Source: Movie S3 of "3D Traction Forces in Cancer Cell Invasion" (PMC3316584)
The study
The authors embed human carcinoma cells in collagen gels containing 1 µm fluorescent beads. They track the beads in 3D and compute the elastic strain energy stored in the gel as cells deform it, then compare cell lines that differ in their ability to invade collagen.

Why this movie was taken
It is one of two time-lapse examples, each from a different cell line. It shows a single A-431 vulva carcinoma cell inside a gel, as brightfield images in one panel. The cell is outlined in white. Coloured contour lines, computed from bead displacements, show the relative change in strain energy density between two successive time steps: blue where tension in the gel is relaxed, red where it is increased, green near zero (colour bar -0.50 to 0.50). Contours are not cell structures. The clock is printed above the image, from 0 to 165 min, with the z position (about -270 µm). No contours are drawn in the last frame. Scale bar 50 µm.

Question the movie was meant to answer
How do the cell's shape and position, and the distribution of strain energy in the gel around it, behave over time?

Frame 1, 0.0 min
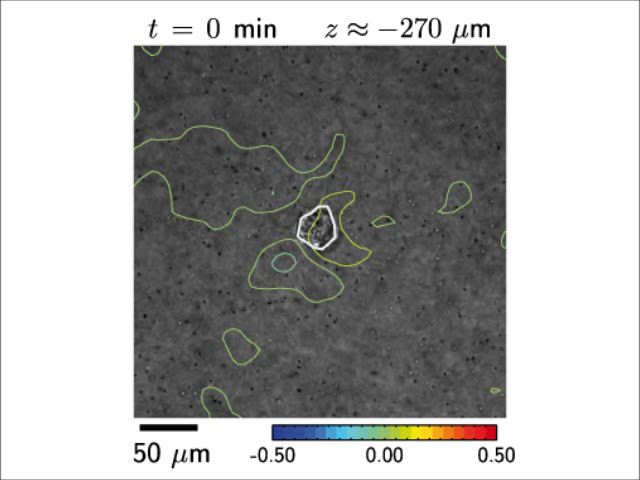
A single A-431 carcinoma cell sits deep inside a collagen network, which it can move through only by pulling on fibres, squeezing through pores or digesting them. In carcinoma cells generally, actomyosin contraction is transmitted to collagen through integrin adhesions. The gel stores that work as elastic strain energy, and the embedded beads report it by shifting with the fibres. Invasion in 3D usually requires a cell to elongate, grip ahead and release behind. A-431 is an epithelial-type line, so the test is whether this cell polarises and moves, and whether its pulling is steady or fluctuates.

At the start the cell is compact and roughly isodiametric, about 35 µm across, with granular cytoplasm and no resolvable protrusion, so its shape shows no front or rear. The gel is nevertheless not quite static: strain energy is rising slightly in a crescent that overlaps one flank of the cell, and falling slightly in a patch beside the opposite flank. The cell is probably tightening its hold on one side while easing it on the other. Both changes are small, and the near-zero contours far from the cell probably reflect measurement noise. Because the map shows change between time steps, it does not reveal how much tension the cell already holds.

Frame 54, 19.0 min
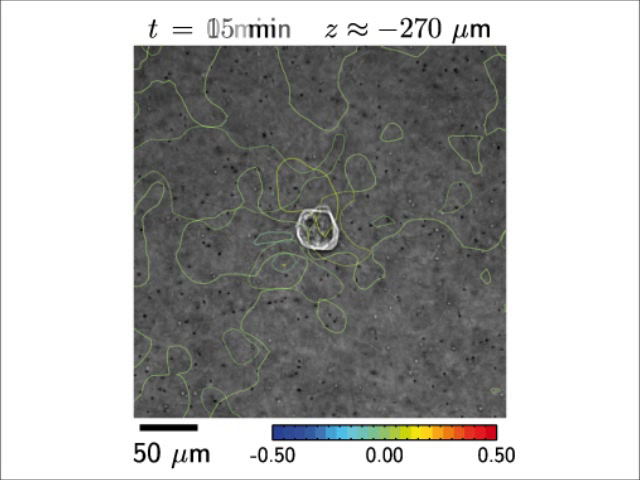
The A-431 cell draws the collagen gently toward itself without moving. By 15 min, now dominant in this blend, beads above it have shifted about 1 µm inward and those below it by roughly 0.3–0.8 µm, although the 0 min map showed only faint rises in strain energy. Because a map is already drawn at 0 min, each map probably describes the 15 min after its clock time, and a faint map does not mean a still gel.

The incoming 15 min map therefore looks ahead. A region of slightly rising strain energy overlaps a different part of the cell edge, roughly a quarter turn from the earlier crescent, while weak relaxation lies close to the patch that was relaxing before. Local actomyosin contraction and adhesion turnover at different parts of the cortex would probably produce this, though elastic recoil or noise in bead tracking could contribute, since the changes remain small.

The cell body stays compact and in place, with no visible protrusion. So far its pulling looks changeable in direction rather than organised along one front–rear axis, though two time steps are too few to establish a pattern.

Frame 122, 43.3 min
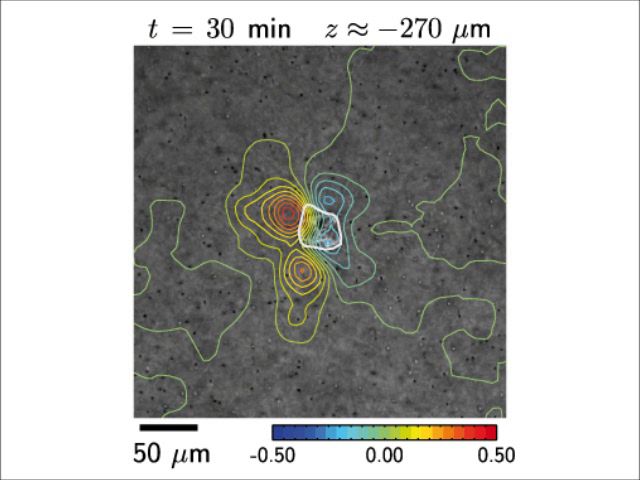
The A-431 cell now goes from weak, scattered pulling to a strong, lopsided redistribution of load. The 30 min map, which describes the step to 45 min, shows strain energy rising steeply at two sites in the collagen along one side, while the gel on the opposite flank relaxes. The stronger focus lies about 12 µm from the cell edge and reaches about 0.4, toward the top of the scale. The side due to tighten includes the region that was weakly easing in the 15 min map, so that bias does not last.

The outline reached by 30 min came before this pull. It is a more angular quadrilateral, with one corner drawn out by about 3 µm beside the stronger focus and the opposite flank also 3 µm farther out, so the cell has spread slightly rather than shifted. The corner may have set up the adhesions through which actomyosin then loads those fibres, while grip weakens opposite. Force balance may involve pulls outside this plane.

Even so, the cell stays compact and essentially in place, so strong asymmetric pulling has not yet become elongation or invasion.

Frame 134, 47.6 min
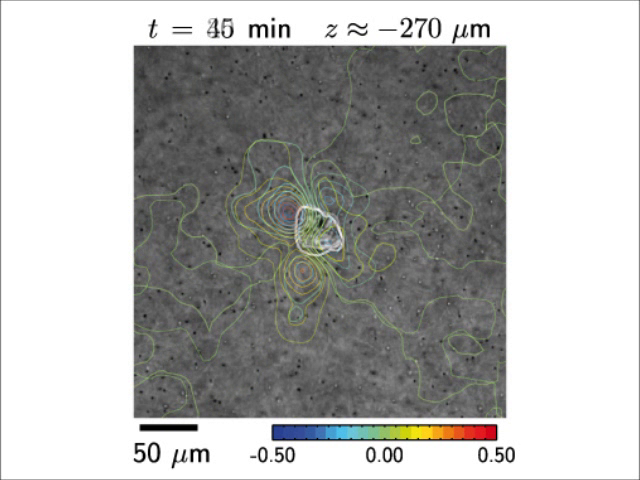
The A-431 cell has completed a strong pull and is about to give the load back. By 45 min, now dominant in this blend, beads beyond the two loaded sites have moved about 0.7–1 µm toward the cell. The incoming 45 min map, which describes the next step, shows nested contours of falling strain energy over the strongest site, nearly as deep as the rise was high, and weaker relaxation over the second. On the opposite flank, which had been easing, slight increases appear.

The incoming outline is rounder and about a fifth larger. Its edge lies 2–3 µm farther toward the strongest site and about 5 µm farther toward the second, so the cell spread into the gel it was loading. Edges that advance on adhesions while actomyosin draws fibres inward would do this.

A brief contraction that subsides, or adhesions that slip, would let stretched fibres recoil. A displacement error at 45 min could also give a rise followed by a fall, but the visible beads did move and the background gel stayed steady, which makes that a poorer explanation.

The pull so far looks like a transient fluctuation, with no elongation or net advance.

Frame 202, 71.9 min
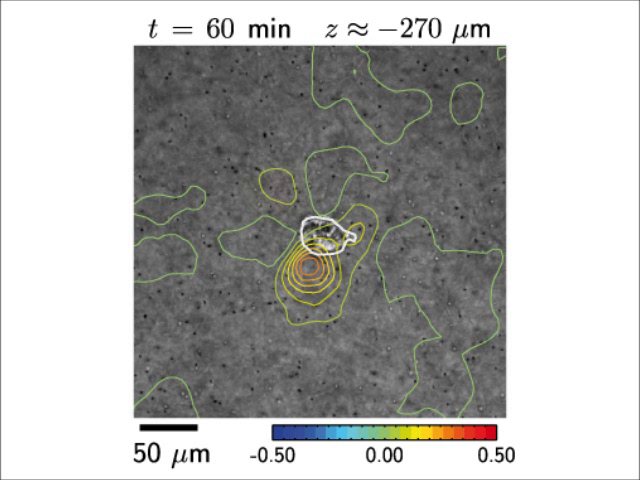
The A-431 cell has let go of the collagen beyond its upper flank and, for the first time, extends a clear protrusion. Between 45 and 60 min its upper edge drew back by up to 9 µm while beads beyond the two loaded sites recoiled by about 1 µm, to within roughly 0.1 µm of their starting places. An edge that withdraws as its gel springs outward fits lost grip there, although a change in focal plane could also alter the outline. The near-complete return suggests elastic deformation, as in collagen gels stretched only briefly (PMC5635002).

The 60 min map, for the step ahead, shows strain energy rising moderately at a single focus about 12 µm outside the lower edge, almost where the weaker of the two earlier pulls was. Integrin adhesions there probably survived, or re-formed, and are pulled on again by actomyosin. No flank shows marked relaxation, so this looks like fresh loading in this plane.

The short, narrow protrusion, roughly 10 µm long, grows from a corner well away from the focus, and strain is due to rise only weakly near its tip. The body's centre has shifted about 6 µm away from the released side, mainly because that edge withdrew.

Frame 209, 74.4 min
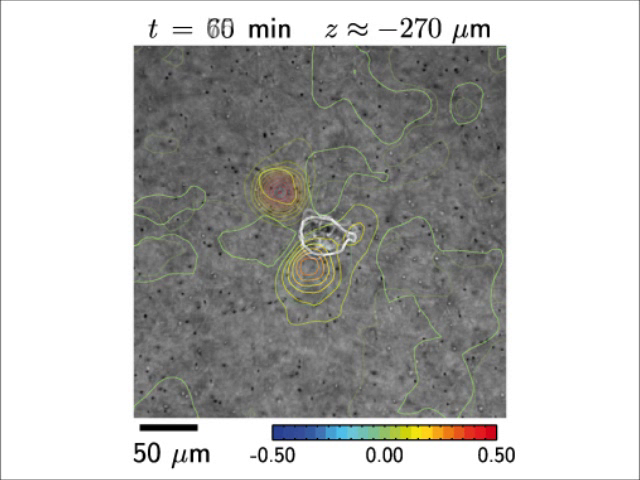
The A-431 cell is pulling collagen in from below and from the side of its protrusion. In the 75 min state now blending in, beads below the cell have moved about 0.9 µm toward it, as the 60 min focus indicated. Beads beyond the protrusion's tip have moved about 0.8 µm toward it, the largest shift yet on that side, although the mapped rise there is weak. The protrusion may be gripping fibres, or that gel may simply follow a general contraction.

The incoming 75 min map describes the next step. Its dense nested contours mark a steep rise in strain energy where the gel near the formerly strongest site had tightened only slightly. The 60 min focus has no clear counterpart yet, so it is uncertain whether that load will be held.

The new focus lies roughly 30–35 µm beyond the cell edge. Strain-stiffened collagen can transmit force over long distances (PMC7192581), so tensed fibres or an out-of-plane extension probably links it to the cell. A local bead-tracking error remains possible. The incoming outline bulges 5–6 µm on the upper flank, partly toward this focus, re-expanding the edge that had retracted. The body has not advanced.

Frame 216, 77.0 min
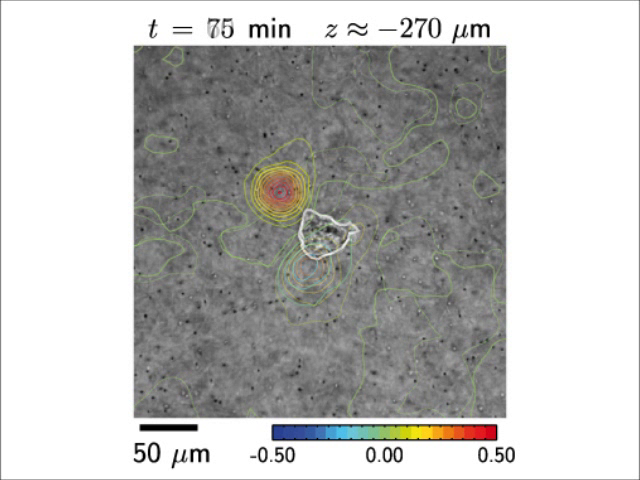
The A-431 cell is about to switch its load from one side to the other. The 75 min map, which describes the step to 90 min, shows collagen beside the lower flank slackening as the gel beyond the opposite upper corner tightens steeply. The pull made below the cell between 60 and 75 min is therefore not held: nested contours of moderately falling strain energy now cover that focus. The distant rise reaches the top of the scale at its centre.

The cell's new shape came before this switch. Since 60 min the upper edge has re-extended into a corner aimed at the upper site, about 30 µm away, and the lower edge has spread about 4 µm toward the gel it was then loading. The corner probably renews a grip on fibres leading to the upper site, as an extended corner also preceded the strong pull that began at 30 min. Adhesion slip or local actomyosin relaxation would explain the release below.

The short side protrusion persists and the body stays put. The lower focus repeats an earlier site closely, whereas the upper one is about 20 µm from the earlier strong pull. Reused anchorages are likely, but they have not produced invasion.

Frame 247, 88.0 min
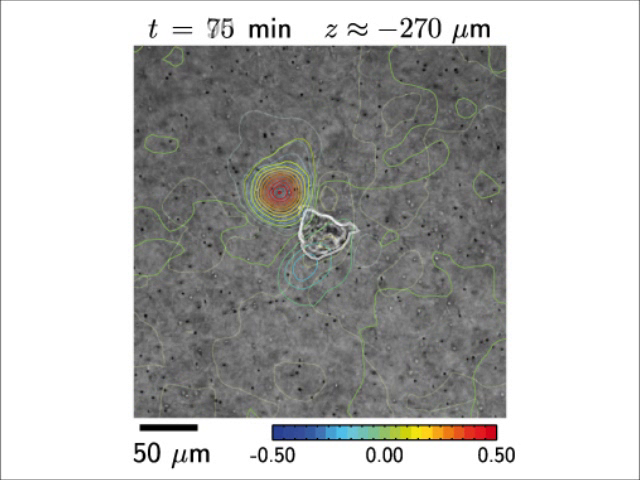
The A-431 cell has pulled hard on the collagen beyond its upper corner and now appears about to release it. The frame blends the 75 min map with the next one. By 90 min beads just outside the upper site have moved about 0.9 µm toward the cell. The incoming 90 min map, for the step that follows, rings that same focus with contours of falling strain energy, reaching somewhat farther into the gel above it. At this site a rise is therefore followed by a fall in successive 15 min steps, as happened between 30 and 60 min.

Bursts of actomyosin contraction through one persistent attachment, each ended by relaxation or adhesion slip, would explain the repetition, with stretched fibres recoiling each time. A displacement error at 90 min would also give a rise followed by a fall. Because the surrounding beads did move, such an error could exaggerate this peak but would not easily account for all of it.

Only slight tightening appears near the lower part of the cell, so the released load has no clear new site. The body stays compact and in place; finer shape changes cannot be judged in the blend.

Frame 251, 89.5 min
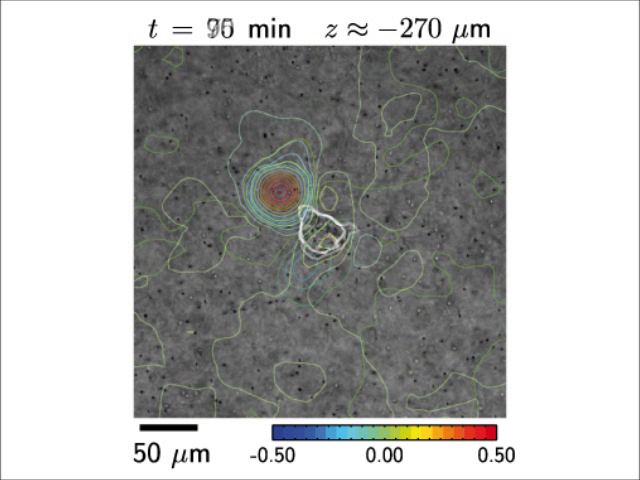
The A-431 cell withdraws its exploratory side protrusion while it tightens the collagen beyond its upper corner. This is the same blend, now weighted toward the 90 min state. The incoming outline ends bluntly where the protrusion was, its tip back by about 13 µm, yet the gel beyond that tip hardly moves. A protrusion whose grip was not carrying much load would probably retract this way once its actin support was lost, although it could also have left the focal plane.

The lower edge pulls in by about 5 µm over the same step in which the gel below slackens, which fits adhesions slipping there. The upper corner, by contrast, reaches 3–4 µm farther toward the tightening focus. Together these changes shrink the outline by about a sixth, as if the rest of the body contracts while the cell keeps and extends one attachment.

The incoming contours show that this upper gel will relax next. The body still has not advanced.

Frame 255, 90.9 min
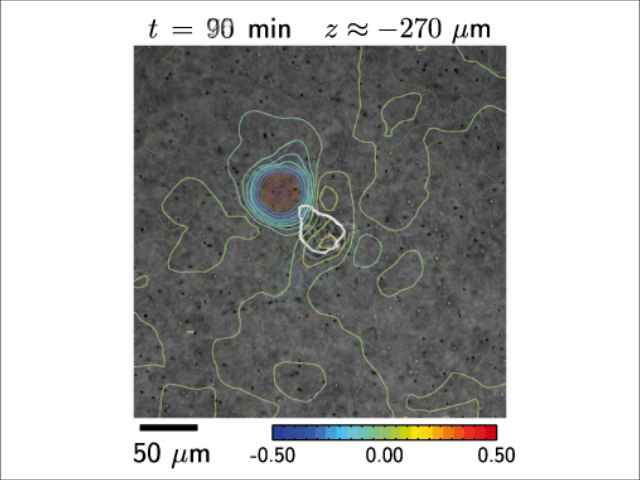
The A-431 cell has completed its pull beyond the upper corner, and the release that follows is as steep as the rise. This is still the same blend, now mostly the 90 min state, whose map describes the step to 105 min. Strain energy there falls steeply, though how deep the fall goes at the centre is still masked by the fading earlier contours.

Since 75 min, beads on the upper side and those beyond the opposite lower side have both moved toward the cell by about 0.7–0.9 µm. Actomyosin therefore probably shortened the cell along this axis. The outline agrees: the side protrusion is absent, the lower edge is drawn in, and the upper corner extends as a short blunt nub toward the loaded collagen. A nub that lengthens while its gel tightens is probably a gripping extension, or membrane drawn out along tensed fibres.

The incoming tightening at the lower end is slight, so the unloading is not matched by an equal pull elsewhere in this plane. The cell remains compact and in place.

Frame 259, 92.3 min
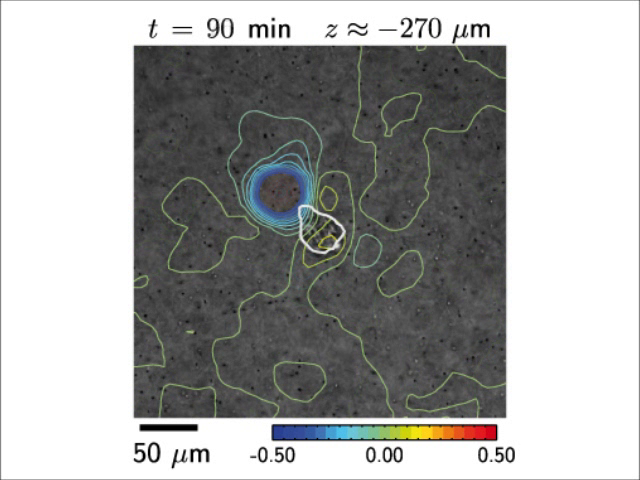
The A-431 cell is about to release its upper pull at least as far as the scale can show. The 90 min map, now nearly free of the earlier one, describes the step to 105 min. Around the focus, strain energy falls to the lowest contour level, and the empty core about 35 µm across probably lies below it. The release starts from a heavily loaded state, because beads just beyond the site stand about 1.7 µm nearer the cell than at the start, the largest displacement so far on that side.

Actomyosin relaxation or adhesion slip with elastic recoil would explain such a collapse. The gel inside the core has changed its appearance more than its surroundings, from strong deformation or a local focus shift, so the exact depth is uncertain and a tracking error at 90 min could add to it.

The slackening region's outer contours overlap the blunt nub, so the release reaches the cell's own edge, which makes a mechanical link to this site more likely. Strain energy rises only weakly at the lower end and at a small spot beside the upper flank, with slight easing near the lost protrusion. The cell remains compact, in place and without a sustained pulling direction.

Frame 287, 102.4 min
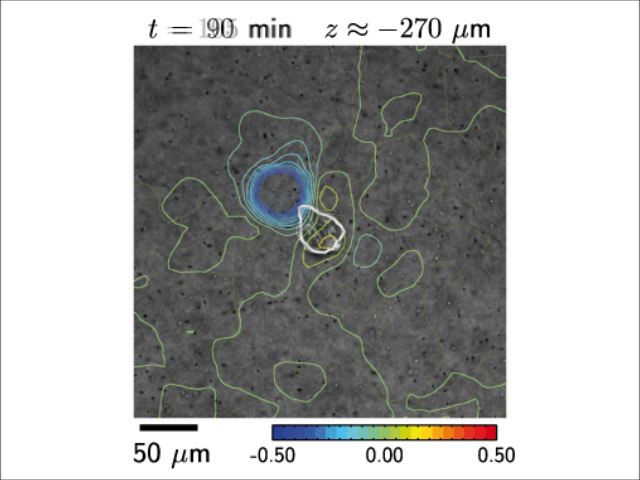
The A-431 cell shows no clear new behaviour here: the 90 min state is held on screen and only begins to blend into the 105 min state, so this is not evidence that the cell was mechanically quiet for 10 minutes. With the earlier contours gone, the core of the slackening region beyond the upper corner is clearly empty inside the lowest contour. This supports the reading that the fall in strain energy there, between 90 and 105 min, runs off the scale, and that the collagen gives back much of the load added between 75 and 90 min.

The cell remains compact, with its blunt nub reaching the edge of the relaxing gel and only weak tightening at its opposite end. That end probably keeps some integrin-based grip while the upper attachment slackens. The incoming contours are too faint to tell whether the cell will pull on the upper region again, as it did after the first release.

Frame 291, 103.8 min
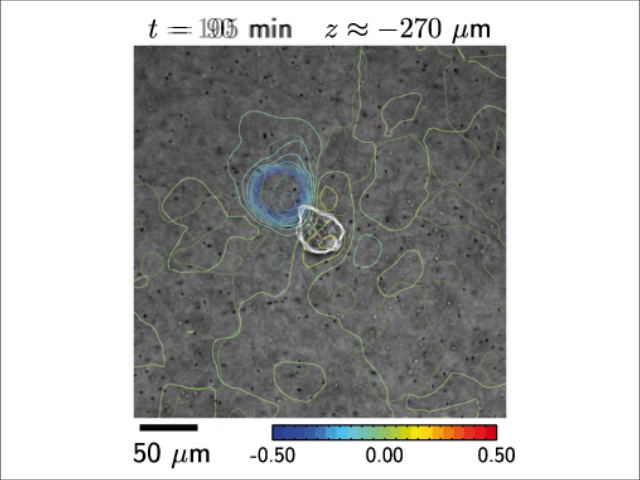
The A-431 cell has slackened its hold on the collagen on several sides, and it does not seem about to pull again on the upper site. By 105 min, now blending in, beads beyond the nub have sprung back about 0.9 µm and those on the side of the lost protrusion and opposite it about 0.5 µm. The faint incoming contours inside the formerly empty core, and just above it, lie on the mild relaxation side of the scale, so the step after 105 min should continue the release far more gently. After the first release, by contrast, a slight rise appeared near this site in the next map.

A steep fall followed by a small one would fit stretched fibres recoiling quickly and then creeping back as the remaining actomyosin tension or adhesions let go. It also makes a tracking error at 90 min alone a less complete explanation, since that would predict neither the wider recoil nor a further fall.

Only a weak slackening patch appears beside the lower flank away from the lost protrusion, and no strong new tightening is visible yet. The two outlines nearly coincide, so the cell remains compact and in place; whether the nub is shortening cannot be judged in the blend.

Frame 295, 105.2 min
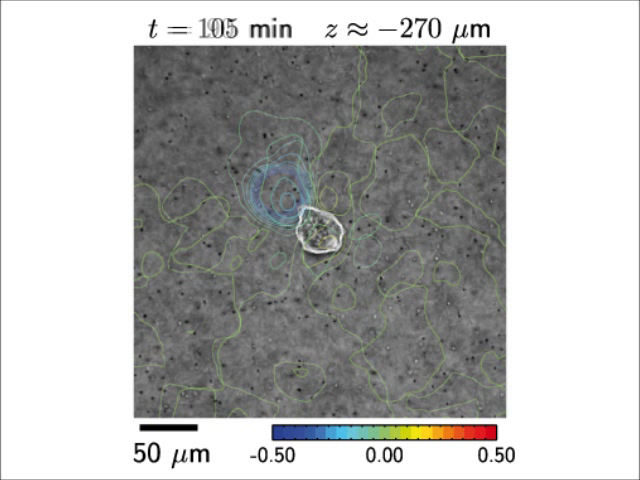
The A-431 cell keeps unloading the collagen beyond its upper corner, and no flank is about to take up a strong replacement pull. The 105 min map, now dominant and describing the step to 120 min, shows nested contours of a mild to moderate fall in strain energy, well short of the previous collapse. That fall is deepest roughly 15 µm from the blunt nub, nearer the cell than the middle of the earlier slackening region. Remaining tension close to the attachment is probably being released, by adhesion slip or waning actomyosin contraction, which strengthens the case that this site is linked to the cell.

Slight easing also persists in the gel on the lost protrusion's side, while the weak tightening at the lower end fades with the old map and has no clear successor. The cell therefore seems to be relaxing overall in this plane, although some steady grip could remain unseen. Its body and nub stay in place, without elongation.

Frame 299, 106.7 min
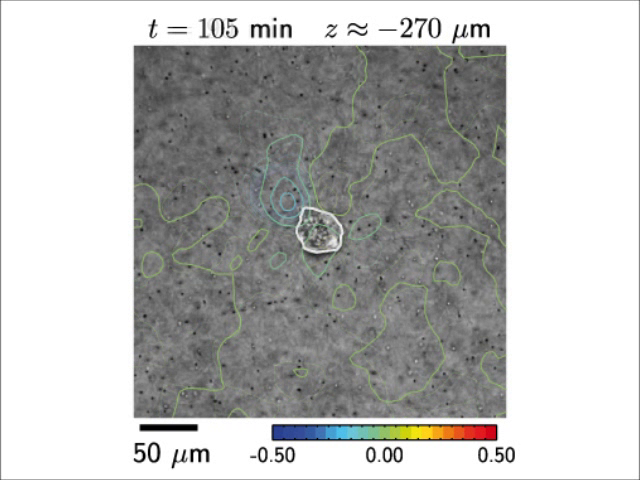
The A-431 cell now appears to be easing its hold on the collagen on several sides at once, rather than moving load between them. Beads above, beside and below it have already moved outward since 90 min, and the 105 min map, nearly free of the earlier one, shows easing continuing to 120 min. The end of the cell opposite the nub shows slight relaxation reaching about 20 µm into the gel. The gel on the lost protrusion's side eases slightly too, and the upper site shows a moderate fall. No site in this plane shows a marked rise.

This favours a cell-wide drop in actomyosin tension over slip at one adhesion, although the weaker changes are close to noise and pulls outside this plane are unseen. Grip at the lower end is probably weakening as well, though a falling load does not mean detachment.

The nub has broadened into a blunt corner as its tip drew back by about 2 µm and the edge beside it moved outward, which fits the fall in tension on that side. The cell body remains compact and has not advanced.

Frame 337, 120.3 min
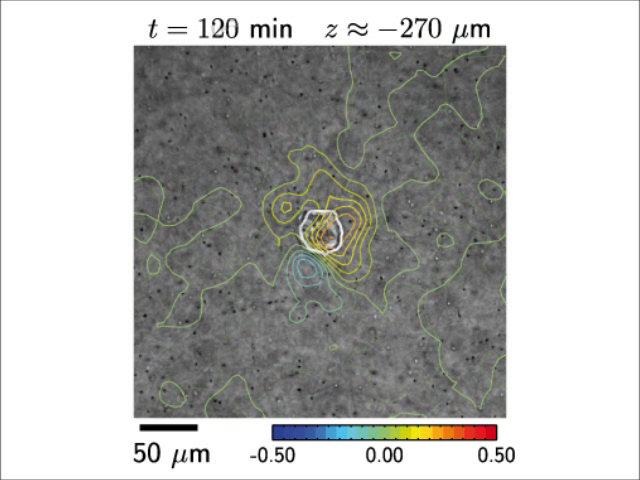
The A-431 cell has finished a long release of the upper collagen and is about to load the gel mainly on the side where the exploratory protrusion was lost. Since 105 min beads beyond the upper corner have moved another 0.8 µm outward, to within about 0.2 µm of where they began, so the gel there recovered almost fully. The upper corner withdrew by 2–3 µm and the edge beside it drew in by about 3 µm over the same step, which fits lost grip on that side rather than a new pull.

The 120 min map looks ahead to 135 min. A broad, moderate rise in strain energy overlaps the former protrusion's flank and extends about 25 µm into the gel, and a weaker arm wraps over the top of the cell to the upper site, which is due to retighten after two steps of release. Beside the lower end, slight slackening deepens into a compact moderate fall.

The easing on several sides therefore looks like a pause, not a lasting loss of contractility. Actomyosin probably shortens against retained adhesions there as grip weakens below, although contours crossing the cell cannot locate those adhesions. The cell is compact, without invading.

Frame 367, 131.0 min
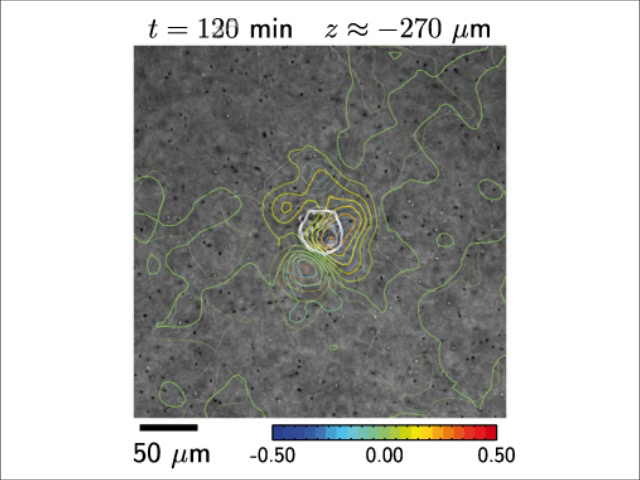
The A-431 cell appears about to reverse its latest redistribution of load, pulling again on the collagen beside its lower end while easing the flank mapped as tightening between 120 and 135 min. Most of this interval only holds the 120 min state. The 135 min map, for the step to 150 min, is just beginning to blend in, but its faint nested contours show strain energy rising where the lower gel had slackened. Contours of falling strain energy appear beside the recently loaded flank and above the cell.

The lower focus lies close to the site loaded from 60 min and released from 75 min, so the cell is probably reusing a retained integrin anchorage. Actomyosin tension falling on one side and rising on the other would explain the exchange, although a displacement error at 135 min could also give such a reversal. The strength of the new pull cannot be read yet. The outlines nearly coincide, so the cell remains compact and in place, with no sign that shifting load becomes movement.

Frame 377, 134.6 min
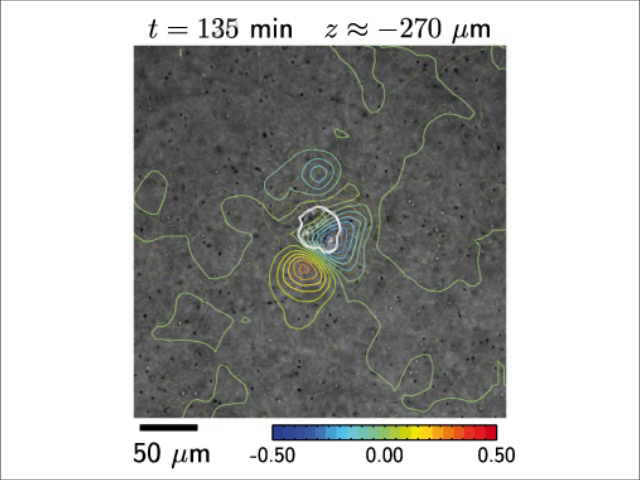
The A-431 cell seems set to swap load between neighbouring flanks, pulling on the collagen beside its lower end while letting go of the flank mapped as tightening from 120 min. The 135 min map, now nearly clear of the earlier one and describing the step to 150 min, shows a compact, moderate to fairly strong rise at the lower site. A comparable fall overlaps the recently loaded flank, and a milder fall lies above the cell, about 30 µm beyond its upper edge.

The pattern is close to a mirror image of the previous map. Actomyosin tension alternating between retained adhesions would produce it; so would a displacement error at 135 min. The latter is harder to dismiss here than for the earlier bursts. By 135 min beads near the upper site had moved about 0.4 µm toward the cell, but those beyond the supposedly loaded flank had not moved inward. A pull outside this plane could hide that.

Some real change accompanied the 120–135 min step: the upper edge domed outward by about 3 µm, undoing its flattening, and the lower edge on the loaded flank drew in slightly. The cell neither elongates nor advances.

